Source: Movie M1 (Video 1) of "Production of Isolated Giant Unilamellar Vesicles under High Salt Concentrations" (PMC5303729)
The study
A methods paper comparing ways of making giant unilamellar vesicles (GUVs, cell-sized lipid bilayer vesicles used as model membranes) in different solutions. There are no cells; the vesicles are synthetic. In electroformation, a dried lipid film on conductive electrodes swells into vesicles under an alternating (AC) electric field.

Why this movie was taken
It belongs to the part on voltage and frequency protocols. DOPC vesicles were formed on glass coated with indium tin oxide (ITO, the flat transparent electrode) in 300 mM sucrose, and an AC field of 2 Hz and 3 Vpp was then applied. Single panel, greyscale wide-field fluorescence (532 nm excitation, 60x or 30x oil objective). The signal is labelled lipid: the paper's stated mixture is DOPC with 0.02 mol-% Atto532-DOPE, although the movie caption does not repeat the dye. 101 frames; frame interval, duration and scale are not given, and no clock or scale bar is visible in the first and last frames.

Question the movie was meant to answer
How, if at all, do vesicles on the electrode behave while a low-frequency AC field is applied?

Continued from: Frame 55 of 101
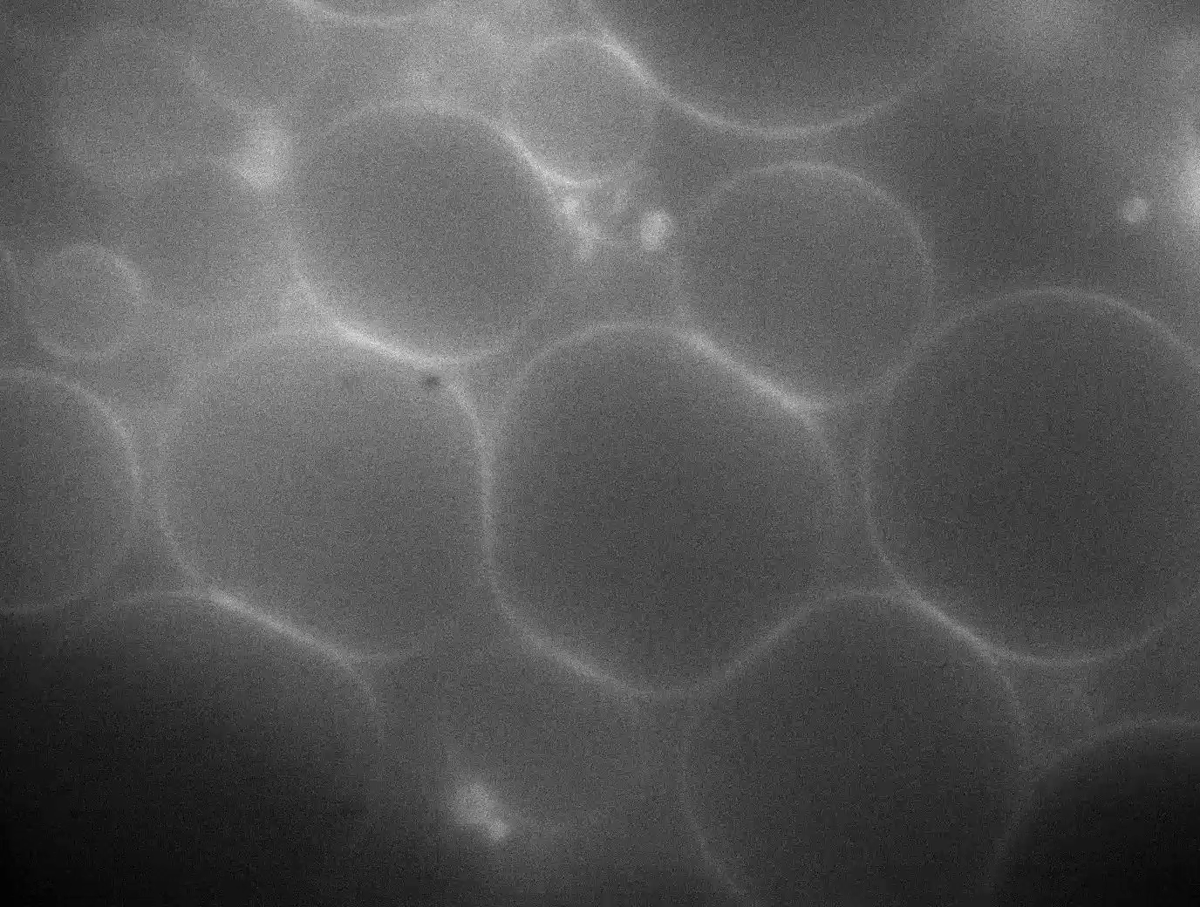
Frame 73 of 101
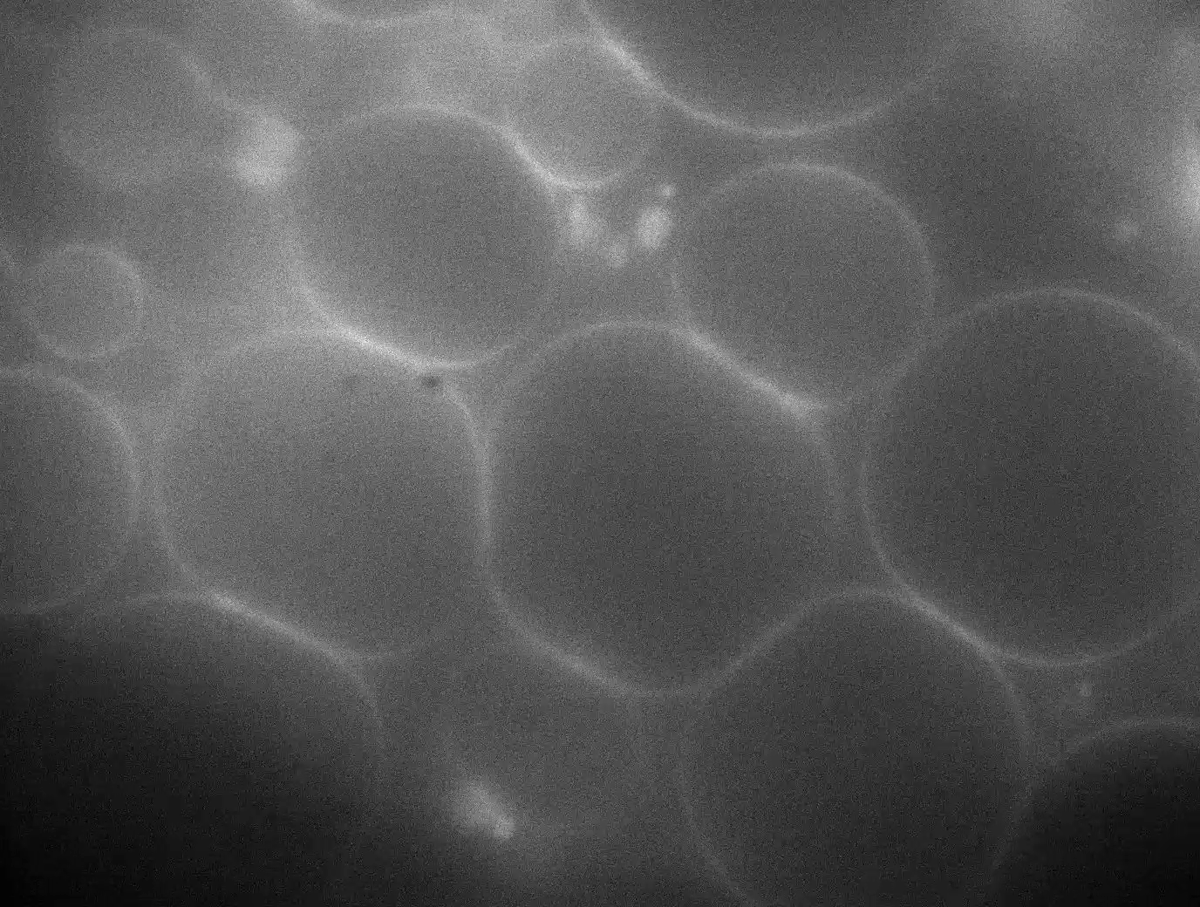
The large vesicles are still rocked without lasting change: after four more cycles they keep the same sizes, neighbours and flattened contacts, with no visible fusion, rupture or detachment. The field evidently displaces or reversibly deforms them without bringing the bilayers to failure.

The small lipid structures between them are what reorganise. The tiny bright speck near the compact vesicle now stays beside it through much of each swing as a regular companion. It is probably a small vesicle or lipid aggregate held there, or a bud or tether end that turns in and out of view. The neighbouring beads pass through a looped strand and then a chain, supporting a flexible, anchored cluster. The tiny particles below the large right-hand vesicle keep jittering but stay in their gap.

The isolated body at upper right has crept most of its width closer to the large right-hand vesicle, though it blurs late in the swing as it changes depth. At the same point in the cycle it has now moved more than two widths since the start, so a slow net drift underlies its cyclic motion, probably carried by flow.

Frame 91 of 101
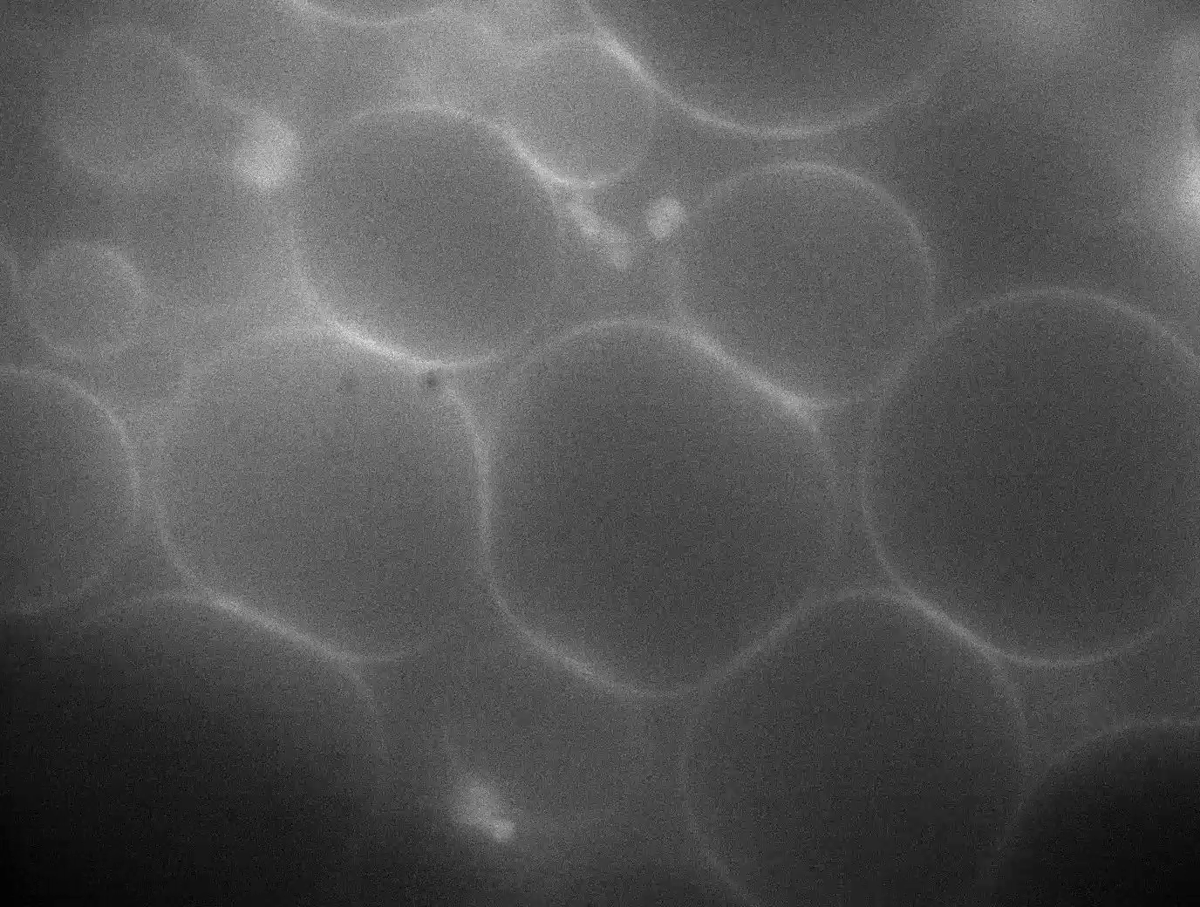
The large vesicles remain trapped in a reversible rocking motion. After four more cycles they keep their sizes, neighbours and flattened contacts, with no visible fusion, rupture or detachment. Packing, and probably residual attachment to the lipid film, restores each vesicle after every swing.

The loosely held lipid keeps reorganising locally. The compact vesicle's companion, clear around frames 78 to 80, is now only a small bump that appears and disappears within one swing, so it is better read as an attached bud or particle turning in and out of view than as a stable new neighbour. The nearby beads shift between a forked strand and a short chain but stay beside the same membrane contact, as a flexible, tethered cluster would. The particles below the large right-hand vesicle are last clear at frame 86 and have then left the gap or the focal plane.

The isolated body at upper right stops approaching the large right-hand vesicle near frame 79 and backs away by about its own width, then fades as it changes depth. Its slow drift therefore turns, as a body carried round in a local circulation might, though one turn cannot establish a loop. The bright upper-left body shows a rim once each cycle, supporting a small vesicle, perhaps with several membrane layers.

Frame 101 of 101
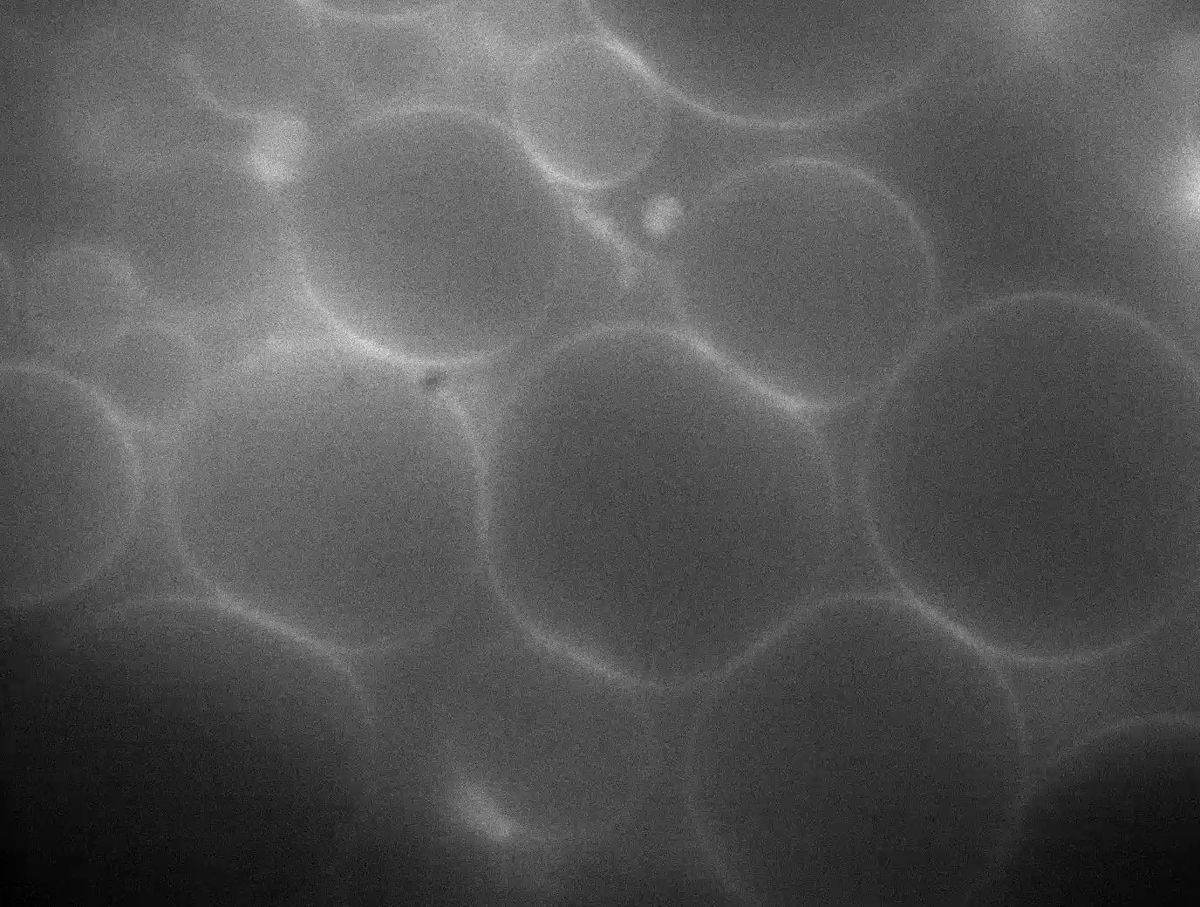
The vesicle layer ends the movie still rocking reversibly. As the swing carries it to a new depth, the left-central vesicle's left edge draws inward, a small vesicle comes into view in the gap beside it, and a rim emerges around the lower clump. A similar arrangement appeared in the previous swing and reversed, so it is not shrinkage or migration. The cycle keeps to about 4.5 frames until frame 96 or so, then similar states recur after three. Skipped frames would explain this sudden change more simply than a new membrane rhythm, although a change in the drive is not excluded.

The beaded lipid straightens into a strand but stays beside its membrane contact, supporting a flexible tether. The isolated upper-right body has faded out and does not return clearly.

Over the whole movie, the large vesicles keep their neighbours and their radii to within about 1%, without visible fusion, rupture or release, so this drive moves them without freeing them. Electroosmotic flow, reversing with the field, probably causes this. Membrane deformation by electrical stress would depend on field squared and peak twice per cycle; without a time scale, the movie cannot separate them.

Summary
DOPC bilayers swollen from a lipid film form closed, fluid shells around sucrose, packed into a layer on the ITO electrode. The whole layer rocks throughout the movie, once every 4.5 frames, steadily for about 21 swings until frame 96. The last few frames recur after three, most simply because frames were skipped. If one swing is one 2 Hz cycle, the camera ran near 9 frames per second and the movie lasts about 11 s, but neither is given, and a slower camera could disguise a faster motion.

At one extreme (frames 2, 11, 20 and 74) the left-central vesicle fills its place and meets its neighbour. At the other (frames 4, 22 and 94) its edge draws inward, and small vesicles and a lower rim come into view. The outlines of four of the largest vesicles widen and narrow together by only 1 to 2% either way, consistent with the layer moving through the focal plane. Their sizes and neighbours last, with no visible fusion, rupture or release. Small lipid bodies move more: one drifts by more than two of its widths, and tiny particles enter one gap near frame 43 and are last clear at frame 86. Field-driven electroosmotic flow probably moves the layer.

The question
Partly answered. Vesicles on the electrode oscillate reversibly and stay put: frames 2, 4 and 6 show an early swing and its reversal, frames 19, 37, 55, 73 and 91 repeat the point in the cycle seen in frame 1, and the rhythm persists almost to the end. The large vesicles show neither detachment nor lasting shape change in this recording. The movie does not show the cause. It has no field-off period, time scale or side view, so a link to 2 Hz is inferred, and vertical motion cannot be fully separated from deformation. The regular rhythm makes manual refocusing unlikely. In other work, lipid layers on ITO under 2 Hz at 3 or 5 Vpp also vibrated in step with the voltage [PMC4021930, PMC4021877]. Protocols lower the frequency at the end to promote fusion and detachment [PMC8622294]; longer exposure, or a different frequency or voltage, might still release these vesicles.

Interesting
1. The compact vesicle near the centre swings by about its own width, yet its mean position stays within about a third of a width. The isolated upper-right body instead drifts toward the large right-hand vesicle until near frame 79, then backs away and fades. This suggests a tether or trap for the first and slow local flow for the second. Moderately sure. Switch the field off, vary frequency, and track recoil; a tether should pull its vesicle back.

2. Large vesicles hold flattened, bright contacts through more than 20 swings without fusing (frames 1 to 101). Their bilayers may be adhering or merely squeezed together by packing; hemifusion, the merging of outer leaflets only, cannot be excluded. Confident that contacts persist, unsure why. Put different dyes in neighbouring vesicles and test lipid and contents mixing, and bleach one side of a contact.

3. The beaded lipid beside the large upper vesicle changes between beads, loops and strands (frames 4, 21, 73 and 101) but stays at one contact. From about frame 29 a strand also appears to reach the rim of the round vesicle across the gap. It could be a tubule that pearls, or beads turning through focus. The anchoring is fairly secure; pearling and bridging are guesses. Fast confocal stacks locked to the field phase would distinguish them.

